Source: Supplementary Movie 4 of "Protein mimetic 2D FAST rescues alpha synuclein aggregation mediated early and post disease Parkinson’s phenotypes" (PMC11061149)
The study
The authors develop small synthetic molecules meant to act on aggregation of the human protein α-synuclein, and test them in vitro, in cultured cells and in C. elegans models of Parkinson's disease. One model, strain NL5901, expresses α-synuclein fused to YFP in body wall muscle. Motility is scored over days of ageing with an infrared-beam plate reader, and movies of the worms accompany those measurements.

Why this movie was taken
It is one of a set filmed on day 3 and day 8 for N2, NL5901, and NL5901 given a compound. This one shows N2, the wild-type Bristol strain used as the healthy control, on day 8, with no compound mentioned. It is a single transmitted-light view on a blue background, with no fluorescent marker. In the motility assay, worms are kept at 20 °C in liquid medium with OP50 bacteria and FUDR (to prevent reproduction); the movie was probably filmed in similar liquid, but this is not stated. Frame interval, magnification and scale are not given, and no clock is printed.

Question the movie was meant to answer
How do wild-type worms of this age move?

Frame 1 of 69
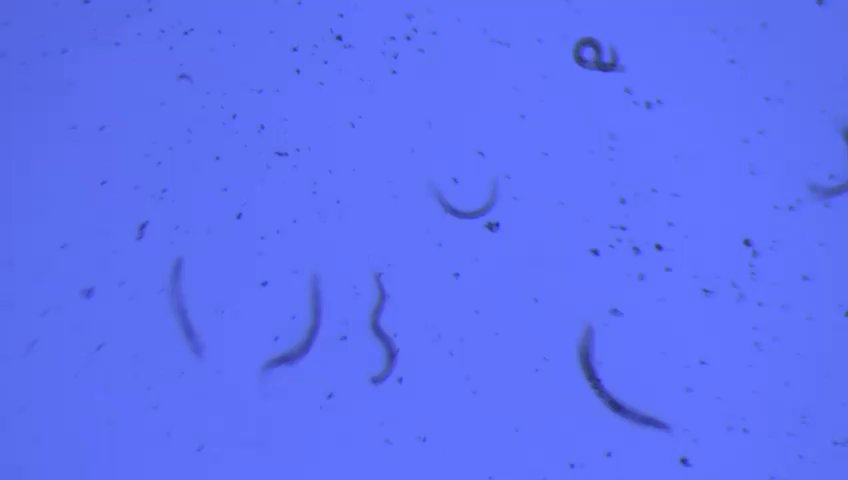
These are wild-type *C. elegans*, whose movement depends on four longitudinal strips of body wall muscle, two dorsal and two ventral, pulling against a pressurised body and elastic cuticle. Cholinergic motor neurons contract one side while GABAergic neurons relax the other. In liquid, alternating this pattern normally produces swimming, in which the body flips between opposite C-shaped bends, roughly one to two times per second in young adults; crawling uses shorter S-shaped waves. Ageing slows this as neuromuscular function and then muscle structure decline. The day 8 N2 worms carry no α-synuclein transgene, so they show what normal ageing alone leaves of this motility, the baseline for judging NL5901.

Six worms lie wholly in view and a seventh is partly visible. Several hold a single bend along the whole body, including a deep U, as expected of one phase of a swimming stroke, so one side's muscle is probably shortened along much of its length. The U-shaped worm's tips are fainter than its middle, which fits fast-swinging ends, though the tips could simply be out of focus. One worm carries a multi-bend, crawl-like wave and another is tightly coiled. A single frame cannot separate active bending from a held posture; later frames must show whether the bends reverse.

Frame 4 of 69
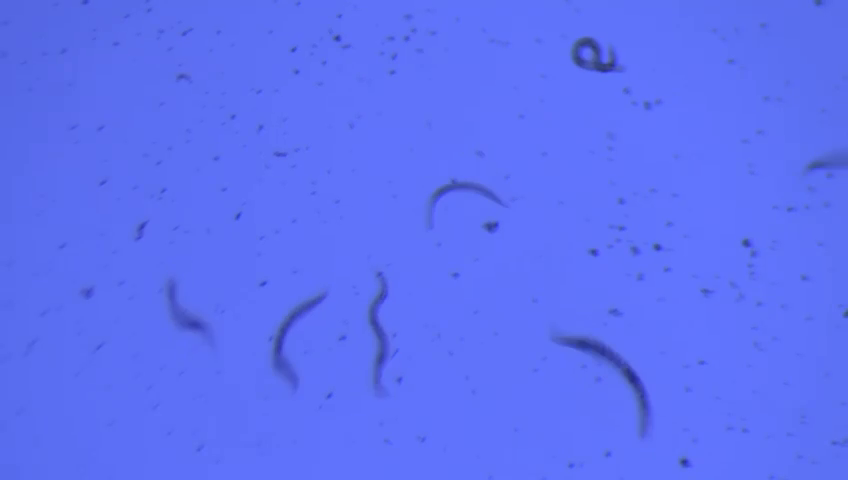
At least three of these day 8 worms are swimming actively: the U-shaped worm, the large worm and the J-shaped worm each reversed their main bend, so shortening has switched to the opposite muscle strips. The reversal travels along the body. In the U-shaped worm, one end curls the new way while the tapered end, probably the tail, still holds the old bend; the large worm shows the same lag. That order fits head-to-tail propagation, in which proprioceptive coupling between motor neurons is known to help each segment follow the one ahead.

The near-complete half-stroke takes about three frames, but without a frame interval this gives no beat rate. The leftmost worm hooks and then swings back one end, its apparent shortening probably a tilt out of plane. The multi-bend worm mainly straightens its lower end, while the coiled worm stays still, so activity varies; whether it is resting, impaired or dead is unclear.

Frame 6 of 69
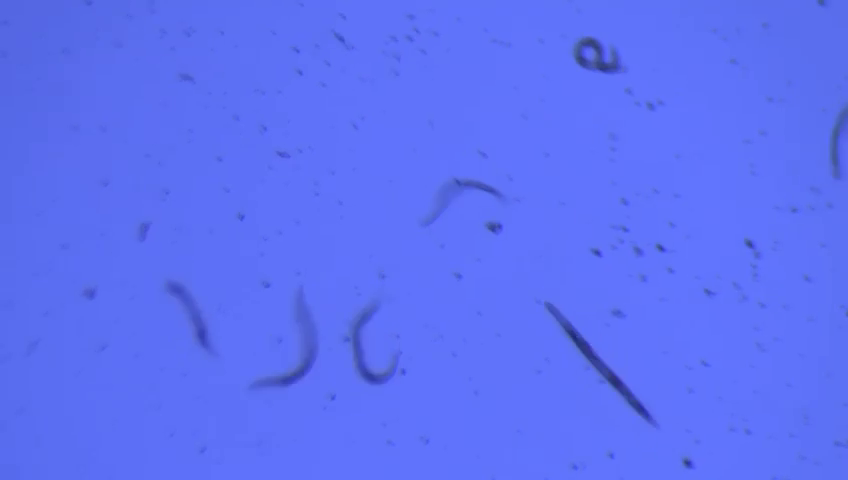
Bending switches sides most clearly in the worm next to the leftmost one, whose main curve flips within two frames. The reversal starts at its lower end, passes through an S shape when old and new bends coexist, then takes in most of the body. This again shows contraction handed along the muscle strips rather than switching everywhere at once, and if the worm is swimming forward, the lower end is probably its head.

The multi-bend worm changes gait: its lower end curls first, then the body adopts one deep C. Its earlier crawl-like wave was therefore not a fixed posture, and its muscles can still bend strongly at day 8.

Other strokes are uneven. The central arched worm holds its bend for a frame before one limb swings open, blurred by speed, while the other lags. The large worm straightens and stays straight, either pausing or bending out of the viewing plane. The worm at the edge also swings, whereas the coiled worm still does not uncoil.

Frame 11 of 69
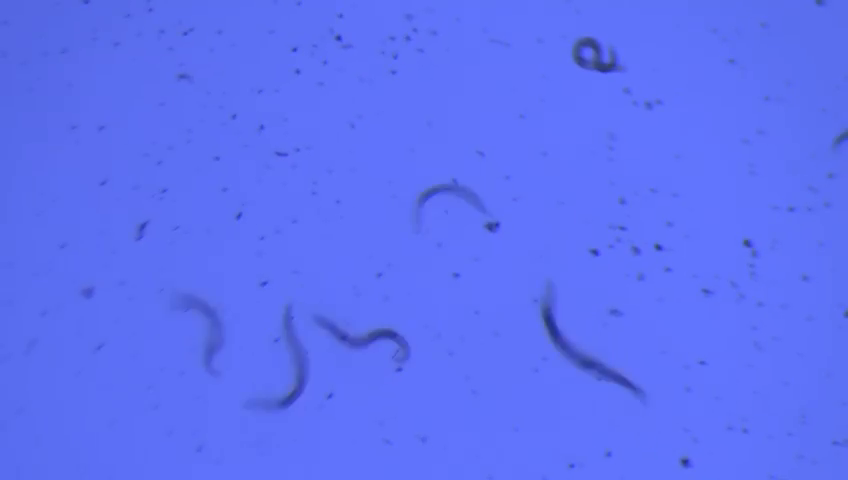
The swimming circuit is now completing whole cycles, with the dorsal and ventral muscle strips taking turns. The worm beside the leftmost one and the central worm each flip to the opposite bend and back in about five frames, matching the earlier half-stroke of about three. In the first worm both reversals begin at the lower end and pass through an S shape, strengthening the case for a repeated travelling wave from a probable head. The leftmost worm also alternates.

The formerly multi-bend worm is slower. It deepens its C into a tight hook for about three frames, then its lower end swings open and curls the other way, leaving an S-shaped body. Prolonged contraction before switching could reflect a turn or age-related slowing.

The large worm looks straight until frame 9, then bends one way and the other. While straight it still moves forward along its own axis, by about 2% of its length per frame, and its visible length dips by nearly a tenth at frame 8 and recovers a frame later. A resting worm would do neither, so it may have kept beating with its bends rolled toward the viewer. The edge worm swings too, while the coiled worm remains unchanged.

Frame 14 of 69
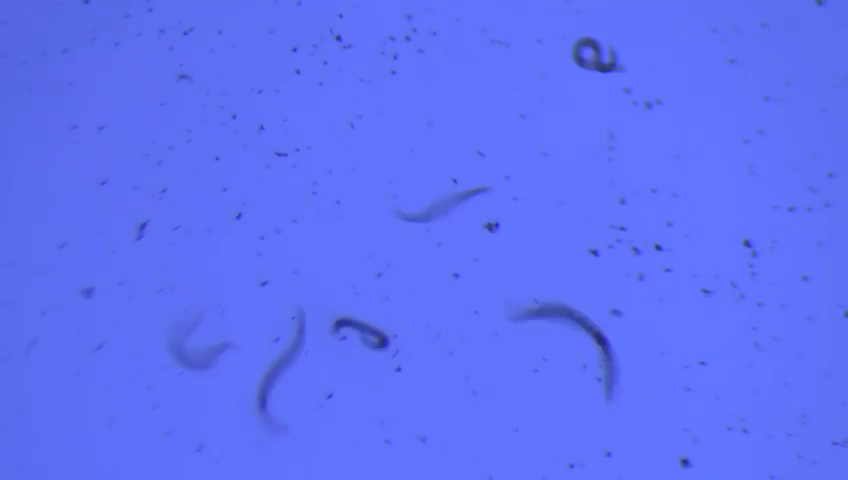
The motor circuit is again passing each bend from one end of the body to the other, and the large worm now shows this plainly. Its upper end turns first, the opposite end still holds the old bend a frame later, and by frame 14 the whole body has arched the other way. That is a complete half-stroke in three frames, so its earlier straightness was not a lasting weakness. The central worm holds its arch for a frame, then reverses from its left end while its right half lags. The leftmost worm and its neighbour reverse from their lower ends. These consistent leading ends are probably heads.

In the formerly multi-bend worm, the bend near its right end tightens until that end folds back beside the body, while the same curvature spreads to the left end. Such sustained, one-sided shortening suggests a turn, or slow relaxation with age; muscle strength is clearly not lacking. The edge worm leaves view, and the coiled worm remains still.

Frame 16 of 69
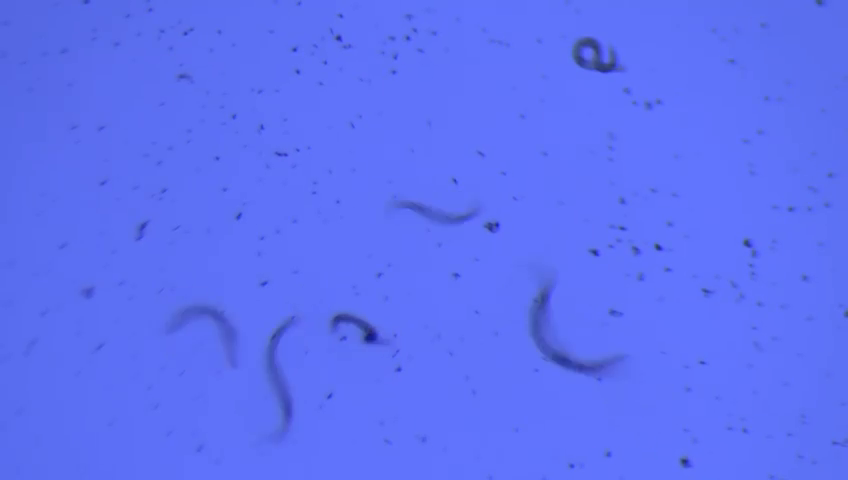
The body wall muscle of four worms goes on alternating sides with little pause, and two worms now finish a half-stroke in about two frames rather than three, although coarse sampling could account for the difference. The large worm passes from an arch through an almost straight shape to the opposite C. Midway, its upper end has already turned while its lower end keeps a trace of the old bend, so the straight shape is a handover between opposing muscle strips, not a rest.

The central worm completes a U, then its left end bends back while the right half still holds the U. The leftmost worm's neighbour does the same from its lower end. Each repeats its earlier leading end, supporting a rhythm that starts at the probable head.

The hooked worm holds its fold for another frame, then the folded end swings out, leaving a dark knot and a faint tip, perhaps tilted out of plane. Its slow bend is thus releasing. The coiled worm remains still.

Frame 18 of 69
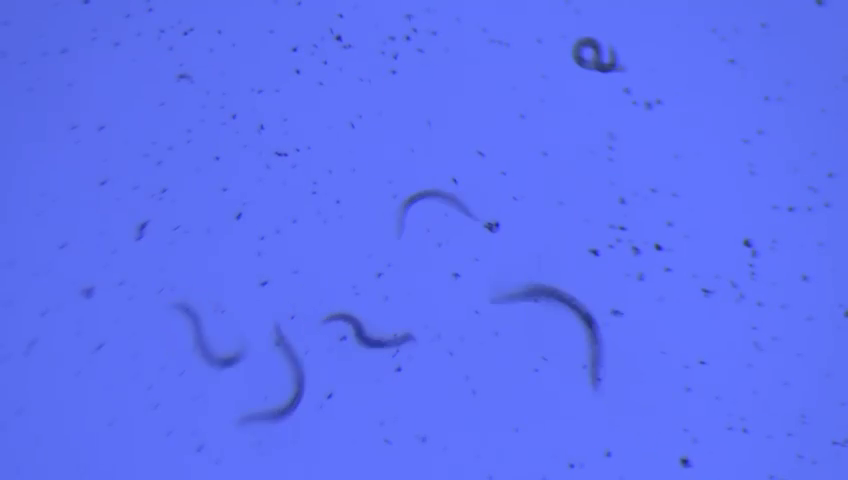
The opposing muscle strips keep handing over contraction, and the hooked worm now rejoins the pattern. Its folded end swings out and curls the opposite way while the other half keeps the old arch, leaving an S. Its muscle therefore relaxed and the antagonists took over, so the long hook was not a fixed contracture; a turn or slow switching remains possible.

The large worm makes another half-stroke in two frames. Midway, its middle is smeared while two darker regions nearer the ends stay sharper, probably because the mid-body sweeps sideways through the liquid about slower-moving points, as expected for a long swimming wave. Its upper end turns first and its lower tip briefly keeps the old bend, as before.

The central worm completes its reversal from the left end, as do the leftmost worm's neighbour and, less fully, the leftmost worm from their lower ends, again supporting those ends as probable heads. The coiled worm remains still.

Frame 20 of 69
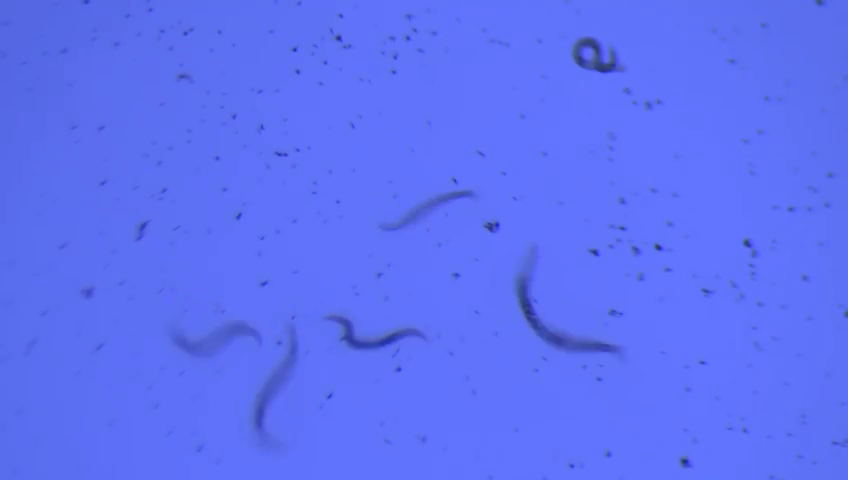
The large worm has settled into a steady beat: this is its third half-stroke in a row to take two frames, so its dorsal and ventral muscle now complete a full cycle in about four. Its upper end again swings first while the lower tip briefly keeps the old curve. Sustained rhythm like this shows that its motor circuit and muscle still work well together at day 8.

The central worm holds its arch for a frame before its left end curls the other way, a longer dwell within the same interval. The leftmost worm deepens its bend into a U, then reverses from the same end as before, as its neighbour does, leaving both S-shaped.

The formerly hooked worm adds a fresh bend at its right end while older bends persist toward the left, giving three alternating curves. Its right end is therefore probably the head, and it has returned to a shorter, crawl-like wave rather than the swimming C. The coiled worm remains still.

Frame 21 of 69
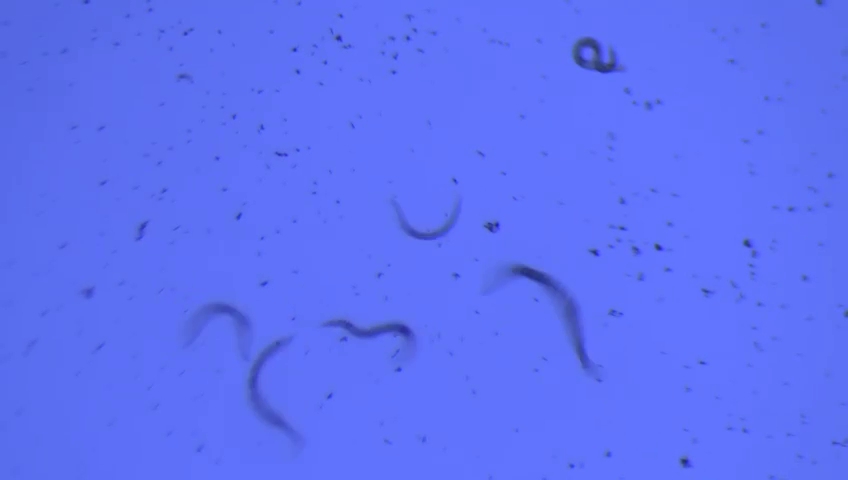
The new bends that had just started at the probable heads now fill most of the body, so the wave of contraction runs the length of a worm within about one frame. The central worm shows this best: its S becomes an even U, meaning one side's muscle is shortened from end to end. The leftmost worm and its neighbour likewise pass from S shapes to single C-shaped bends.

The large worm keeps its fast rhythm. Its body has already arched to the opposite side, and its upper end is smeared from a rapid sweep, while the lower tip still flicks the old way. This is the same order as in its earlier strokes.

In the formerly hooked worm, the bend near the right end deepens and that end blurs, while the older left-hand bends flatten. This supports the right end as its head, and the crawl-like wave may be giving way to a longer bend. The coiled worm remains still.

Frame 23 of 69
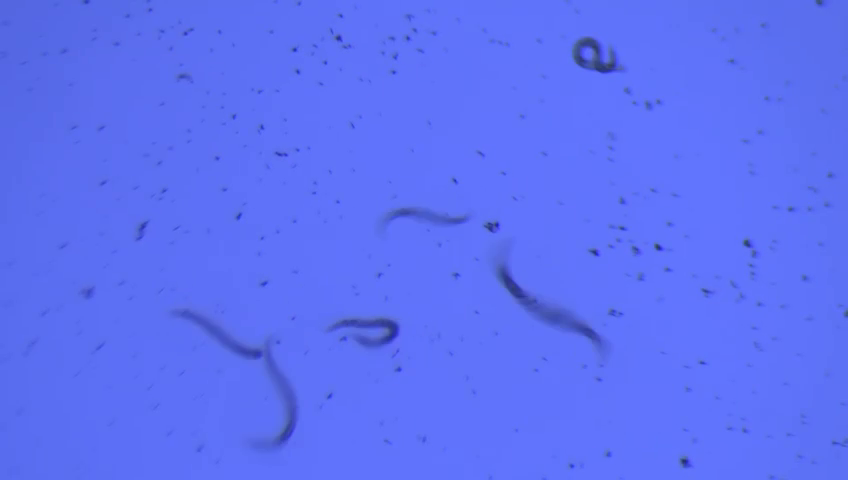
The motor circuit keeps passing bends along the body, and the large worm completes a fourth successive half-stroke in about two frames. It holds its arch while the upper end sweeps, then bends the opposite way with the lower tip still in the old curve. The central worm opens its U from the left end, and the leftmost worm's neighbour reverses from its lower end, keeping the same probable heads.

The leftmost worm unfolds to a shallow reverse curve, starting where its lower end meets or crosses its neighbour's upper end. Both keep swimming, with no obvious escape response, though crossing at different depths would look the same.

The formerly hooked worm folds its right end back into a hairpin while the rest straightens. Contraction is thus concentrated near its probable head rather than spread along the body, which weakens my suggestion that a longer bend was developing. Recurring deep folds favour repeated turning over a fixed muscle defect, though age-related poor coordination remains possible. The coiled worm remains still.

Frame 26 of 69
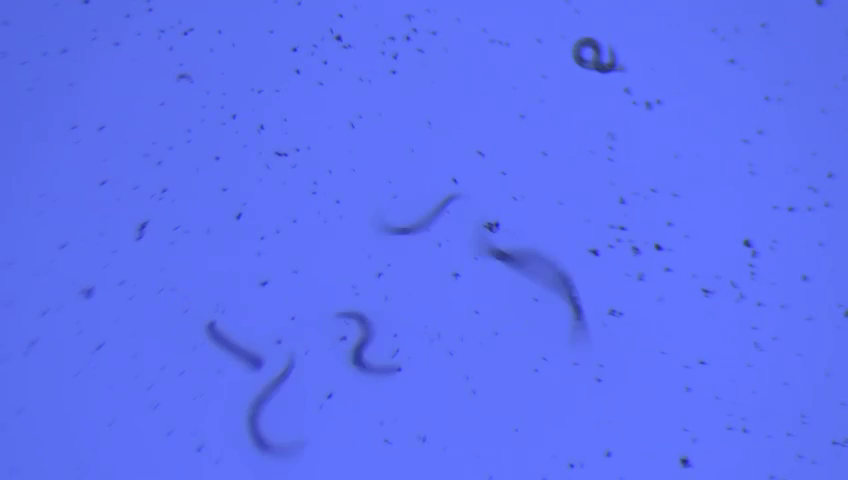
The motor circuit releases another deep fold in the hooked worm. It holds the hairpin for a frame, with the two halves nearly parallel, then the folded end swings out and curls the opposite way, leaving an S. The old bend persists toward the other end, so the new contraction again starts at the probable head. This repeats its earlier hook and release, suggesting a recurring turn-like movement, though slow switching with age remains possible.

The large worm reaches a deep C, then reverses in two frames, upper end first, keeping its rhythm. The central worm deepens its arch before flipping within one frame, and the leftmost worm's neighbour deepens its C, then reverses from its lower end.

The leftmost worm looks progressively shorter, too much for contraction alone. It has probably tilted or rolled, so that its dorsoventral bends point toward the viewer, and little bending in view need not mean it has stopped. The coiled worm remains still.

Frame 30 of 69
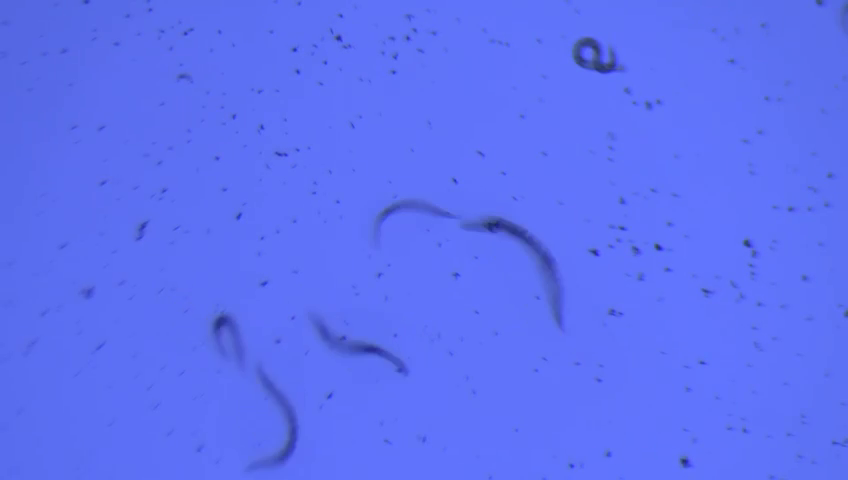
The leftmost worm's motor circuit had not stopped. Its body lengthens back into view within a frame, then folds at its upper end into a narrow hairpin by frame 30. Muscle cannot lengthen a worm that much, so this supports my earlier reading that it had tilted or rolled.

Its neighbour and the central worm each pass from a deep bend to the opposite one in about three frames. Their usual leading ends turn first while the rest holds the old curve, so both briefly form an S, again fitting a wave from the probable head. The large worm still needs only two frames, upper end first, so its rhythm is faster and steadier than theirs.

The hooked worm curls its right end into a tight knot, then releases it and extends into a shallow S. This third hook clears within about two frames of its tightest point, which argues against relaxation that is always slow and favours repeated turning, although tilting may exaggerate the knot. The coiled worm remains still.

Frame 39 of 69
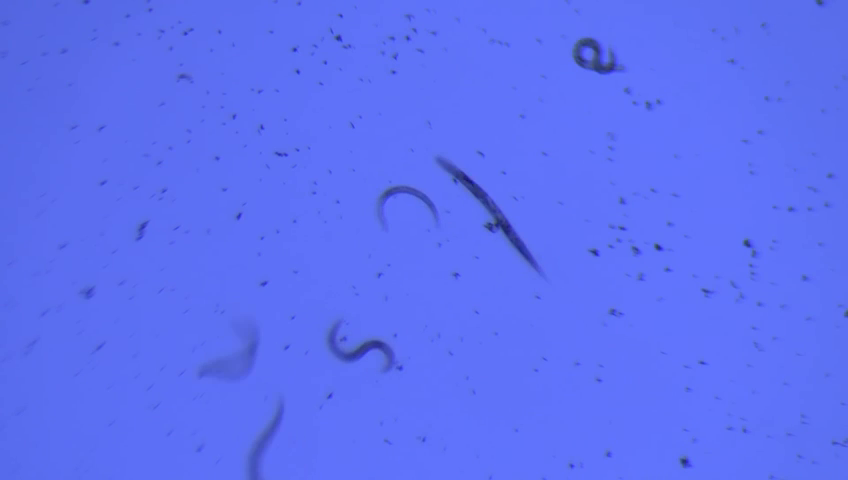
The large worm probably rolls about its long axis, turning its bends out of view while it keeps swimming. It reaches the opposite bend at frame 31 and bends back by frame 34, upper end first, then flattens through a shallow S and looks straight by frame 37 and nearly so at frame 39. Yet it goes on advancing along its axis at its earlier pace, about 3.5% of its length per frame, and its visible length jumps by about a tenth between frames 37 and 38 as its blunt, dark ends turn thin and faint. Muscle cannot lengthen a worm that fast, and an animal this small hardly coasts in water, so a rest fits poorly. Bends too slight to see remain possible.

The central worm shows what a true hold looks like. After a U at frames 34–35 it flips to an arch and keeps it from frame 37 to 39, with almost no forward progress. Brief motionless holds in a bent posture are known in swimming wild-type worms (PMC7478975).

The leftmost worm is strongly foreshortened around frames 31–33, then alternates again, its fan-shaped smear at frame 39 showing a rapid sweep. Its neighbour swims partly out of view. The hooked worm's right end becomes a dark knob as the body shortens, then opens into a clear S, so part of its turning is probably out of plane. The coiled worm remains still.

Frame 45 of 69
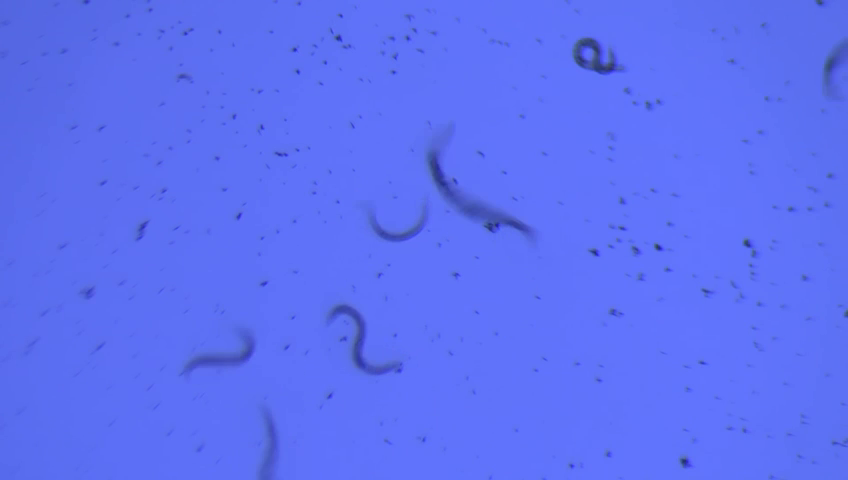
The large worm's bends swing back into view, and it is already beating at its old rhythm. It still advances along its axis at frame 40, when its upper end begins to bend sideways; by frame 41 the whole body is bent, and it reaches opposite bends at frames 43 and 45 with the lower tip lagging. Because it never stopped travelling, the straight spell looks more like a roll out of the viewing plane than a pause, and the immediate return of the two-frame half-stroke fits a rhythm that never stopped.

The central worm holds its arch for a frame more, about four in all, then passes through an S to a U, left end first. The long part of this stroke is the hold; the switch takes only two or three frames.

The hooked worm now behaves differently: from about frame 41 its right-hand bend runs out as a new bend grows at the opposite end. If the right end is its head, the wave is running backward, as in a reversal, which in *C. elegans* often precedes deep turns; otherwise my head assignment was wrong. The leftmost worm and its neighbour keep bending, and a curved worm comes into view at the edge. The coiled worm remains still.

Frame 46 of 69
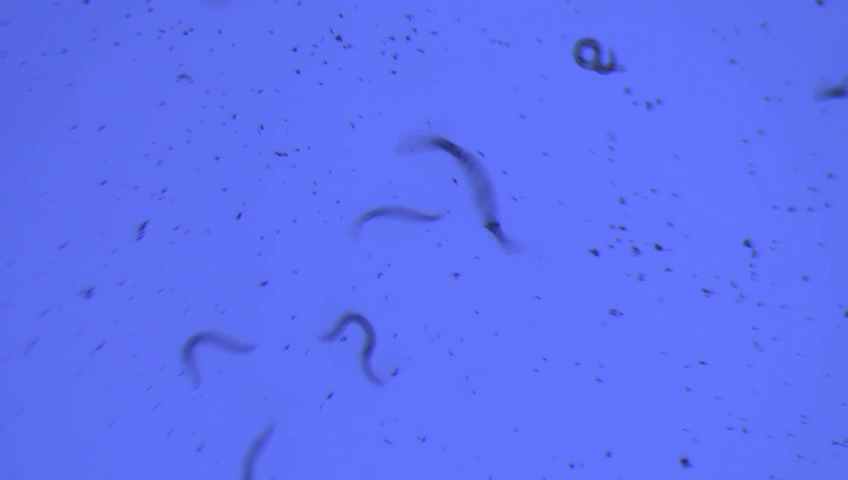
Four swimmers switch contraction to the opposite muscle strips within this single frame, and each again hands the new bend along the body. The large worm arches the other way, its probable head smeared by a fast sweep while the lower tip keeps the old curve. Its earlier half-strokes took about two frames, but this reversal may be incomplete, so it need not mean a faster rhythm. The central worm's U has become a shallow arch whose left end already curls the new way while the right end still holds the old bend. The leftmost worm does the same from its lower end, and its neighbour's visible part also reverses.

The hooked worm's arch moves toward its right end, where the older bend has shrunk, and a new opposite curve starts at the left tip. This confirms a left-to-right wave, so either the worm is still reversing or its left end is the head. Several cycles in this direction would favour the latter. The edge worm shows only a tip, and the coiled worm remains still.

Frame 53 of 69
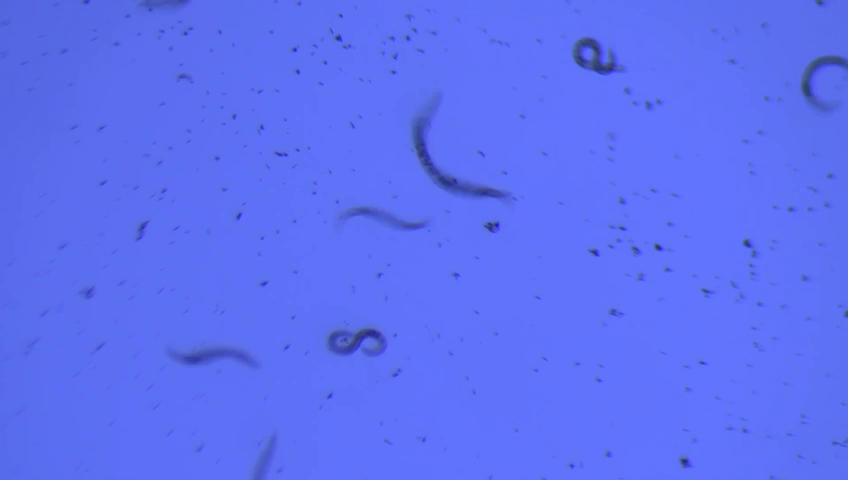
The hooked worm's body wall muscle winds it into a figure of eight, with opposite sides strongly shortened in its two halves. The new bend at its left end grows into a closed loop while the older arch is pushed rightward and curls up the right end. The wave has now run left to right since about frame 41, so its left end is probably the head, or the reversal is prolonged. Slow progress and tight curvature resemble crawling or coiling rather than swimming.

The large worm keeps a four-frame cycle, reaching opposite arches at frames 47, 49, 51 and 53. Its reversal at frame 46 was indeed incomplete, so the rhythm had not sped up. The central worm holds its arch, passes to a U and then an S, taking about seven frames per cycle. Wild-type beat rate thus differs nearly twofold between these day 8 animals.

The leftmost worm's dark, foreshortened end at frames 51–52 suggests bending out of plane. At the top edge, another worm dips one end into view at frame 51 and sweeps it sideways by frame 53, so it too is beating. The coiled worm remains still.

